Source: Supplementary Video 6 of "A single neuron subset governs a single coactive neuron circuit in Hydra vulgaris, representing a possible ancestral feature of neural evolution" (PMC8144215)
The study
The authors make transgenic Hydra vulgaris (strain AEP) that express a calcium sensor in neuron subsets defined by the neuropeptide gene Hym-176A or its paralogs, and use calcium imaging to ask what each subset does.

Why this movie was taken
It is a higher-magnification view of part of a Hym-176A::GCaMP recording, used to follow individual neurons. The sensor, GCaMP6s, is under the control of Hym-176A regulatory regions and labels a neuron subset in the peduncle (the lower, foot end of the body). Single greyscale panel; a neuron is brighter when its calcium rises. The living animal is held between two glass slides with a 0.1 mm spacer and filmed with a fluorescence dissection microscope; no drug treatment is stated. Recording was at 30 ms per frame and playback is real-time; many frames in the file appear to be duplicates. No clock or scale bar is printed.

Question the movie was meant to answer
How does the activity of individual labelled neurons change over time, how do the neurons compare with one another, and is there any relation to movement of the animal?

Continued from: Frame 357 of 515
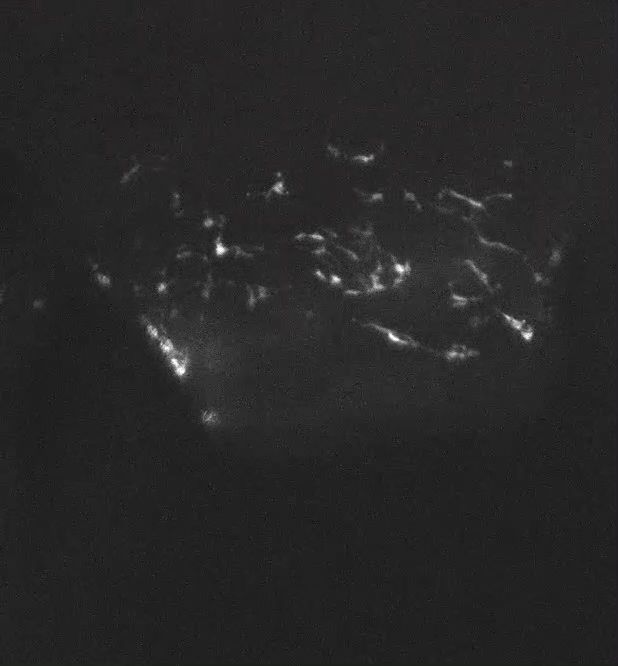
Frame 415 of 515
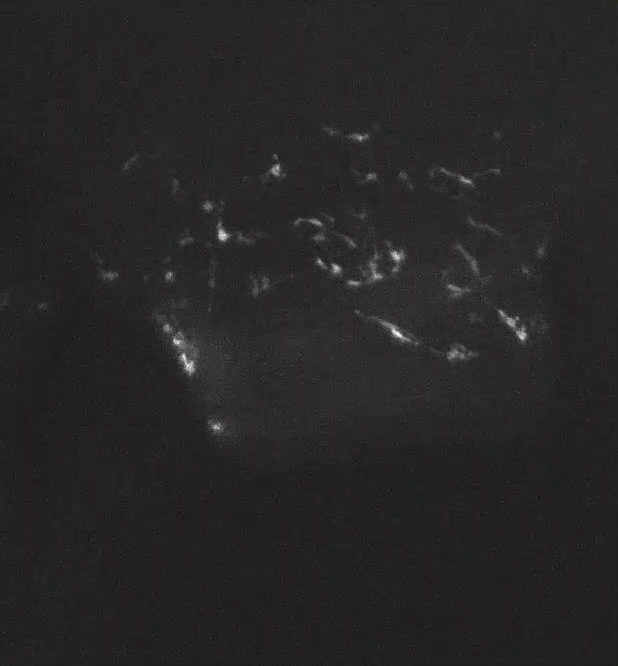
The peduncle makes a long, strong stretch during the longest silence of its Hym-176A neurons so far. No burst occurs. Calcium from the previous one keeps draining away and ends at its lowest level yet, about a third lower than at the start of the interval. The dimming of flank cells and neurites is this shared decline, although bleaching, stretching and focus may add to the lower floor.

As the signal falls, the rows open by about eleven percent and the flanks close in by four to five percent. Cells nearest the body column travel far along the axis, the central cluster about half as far, and the foot-end cells hardly at all, while the lowest bright-flank cell slips toward the disc. The lengthening gathers speed once calcium is well past its peak. It fits ectodermal muscle relaxing while circular endodermal tone and internal fluid push the stalk out. With no burst to interrupt it, the stretch goes on for more than a second without a break, so bursts in this net are not needed for elongation and may normally limit it.

A thin process beside the bright soma in the bright-flank half becomes straighter along the axis, probably drawn out with the epithelium or brought into focus.

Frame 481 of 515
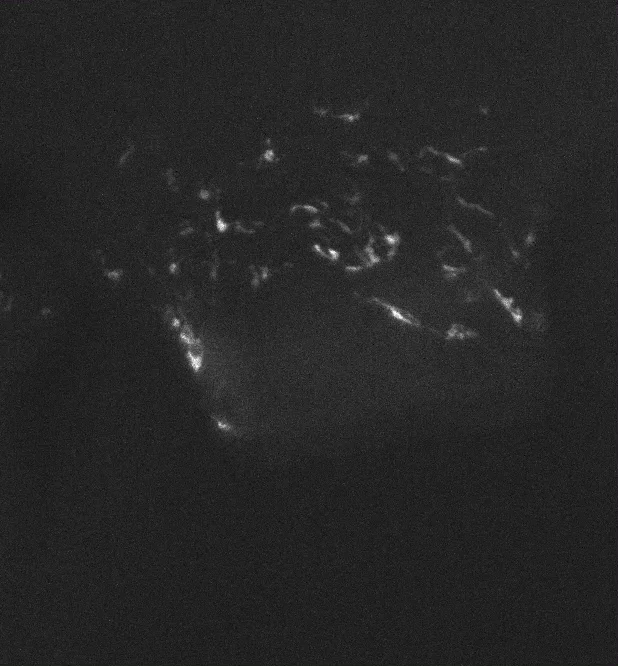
The Hym-176A neurons fire a sixth synchronous burst, and the stretching peduncle recoils. From about frame 419 nearly every cell brightens within a few frames of the others, by over two fifths on average, peaking near frame 430 before a slow shared fall. It comes about 3.2 s after the previous onset, the longest gap so far. The thin process beside the bright soma is clearer during the rise and fades afterwards, so calcium as well as focus affects how well it is seen.

The stalk was lengthening at over seven percent per second when the burst began. It loses half that speed in about 0.15 s and reverses within about 0.2 s. The rows then close by about two percent and the foot-end cells, almost at rest before, surge toward the body column. By about a second after onset the recoil is over, and in the last second, as calcium falls, lengthening resumes, leaving a net gain of about two percent. The flanks close by three percent in all, and the turn speeds up with the burst, to nearly three degrees in total. Calcium leads the recoil only slightly, so the neurons could be driving ectodermal muscle or sharing its command.

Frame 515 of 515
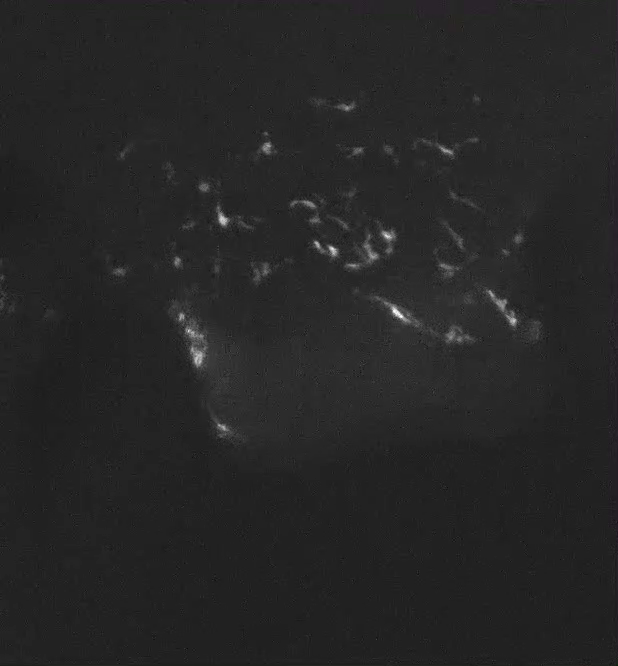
The Hym-176A neurons stay silent after their burst, and the peduncle lengthens again. Calcium falls about a tenth further, in all parts of the net, and no new rise appears in the nearly three seconds since the last onset. The patchier bright flank and softer neurites belong to this decline, with some loss of focus likely.

The rows open by five to six percent and the flanks close in by about three to four percent. Cells nearest the body column move farthest and the foot-end cells are almost still or slip slightly toward the disc, so the stalk is being extended from the column side. Relaxing ectodermal muscle with circular endodermal tone explains this better than a turn, which has largely subsided. 

Across the recording the pattern is consistent. Six shared bursts were each followed within about a quarter of a second by shortening or by a halt in lengthening, and lengthening resumed in the gaps between them. The labelled neurons behave as one synchronous unit that is active with shortening, while the slow turning is not tied closely to their firing. That they cause the muscle to contract is a good guess, but muscle activity is not reported here.

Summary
The Hym-176A neurons of the peduncle fire as one unit. Six shared calcium bursts begin at about frames 8, 76, 161, 229, 314 and 419 (0.2, 2.3, 4.8, 6.8, 9.4 and 12.5 s at 30 ms per frame). In each, nearly all of 39 tracked cells and neurites brighten, typically by 28–45%, reach their peak in about 0.3–0.6 s and lose half the gain in a little under a second. Gaps are 2.0, 2.6, 2.0, 2.6 and 3.2 s.

The tissue answers each burst. About 0.1–0.15 s after calcium starts to rise, the speed of lengthening has changed by half. The first two bursts shorten the labelled region by about 3% and 2% and widen it slightly. The later four meet a stalk lengthening at 7–8% per second and stop it within about 0.25 s, with a recoil of 0.6–2%. Lengthening resumes as calcium falls. The region is about 4–5% shorter near frame 120, level with its start at frame 167, 14% longer at 321 and 36% longer at 515, while the flanks end about 10% closer. A slow turn of nearly 20° in total runs through bursts and gaps alike.

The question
Activity over time is a train of synchronous bursts. The neurons compare closely: they differ in brightness, and their ranking is mostly kept (rank correlation 0.98 at frame 81, 0.83 at 515, relative to frame 17), but they rise within about 0.1 s of one another with no clear wave. In other work, the large peduncle neurons expressing Hym-176A also express innexin-2 (PMC10942621), and its gap junctions there could let them fire in step (PMC3882753). There is a clear relation to movement: bursts go with shortening or with a halt in lengthening, and silence with lengthening. This fits the contraction-burst circuit and the action of Hym-176 peptide on ectodermal muscle (PMC7266959). The movie does not prove cause, because unlabelled neurons of that circuit may fire at the same moments and muscle carries no sensor. The falling brightness floor could be lower resting calcium, bleaching, stretch or focus.

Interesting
1. The bursts act as a brake on elongation. The parent recording shows the extended animal with a dim net, then a run of bursts as it contracts, then these last bursts, then no strong peduncle burst while it elongates. Probably ectodermal tension is renewed by each burst and lost between them. I am confident of the timing, moderately of the cause. Imaging ectodermal calcium with these neurons, then silencing them in mid-burst, would test it.

2. The effect of a burst depends on the state of the stalk. Early bursts shorten it, middle ones mostly hold it, and the last, after the longest gap, recoils it by about 2% yet lengthening returns. Opposing pressure and circular endodermal tone may be growing, or muscle may respond less. In other work both muscle layers respond together to the contraction circuit (PMC10942621). Paired imaging of both layers would help.

3. Neurons change shape with the tissue. One of the paired cells near the basal disc goes from open and rounded (frame 1) to a narrow spindle (frames 321 and 515), and the foot-end soma becomes slanted and longer. The net is probably stretched with its epithelium, though viewing angle could mimic this. Volumetric imaging with a calcium-insensitive membrane label would tell.

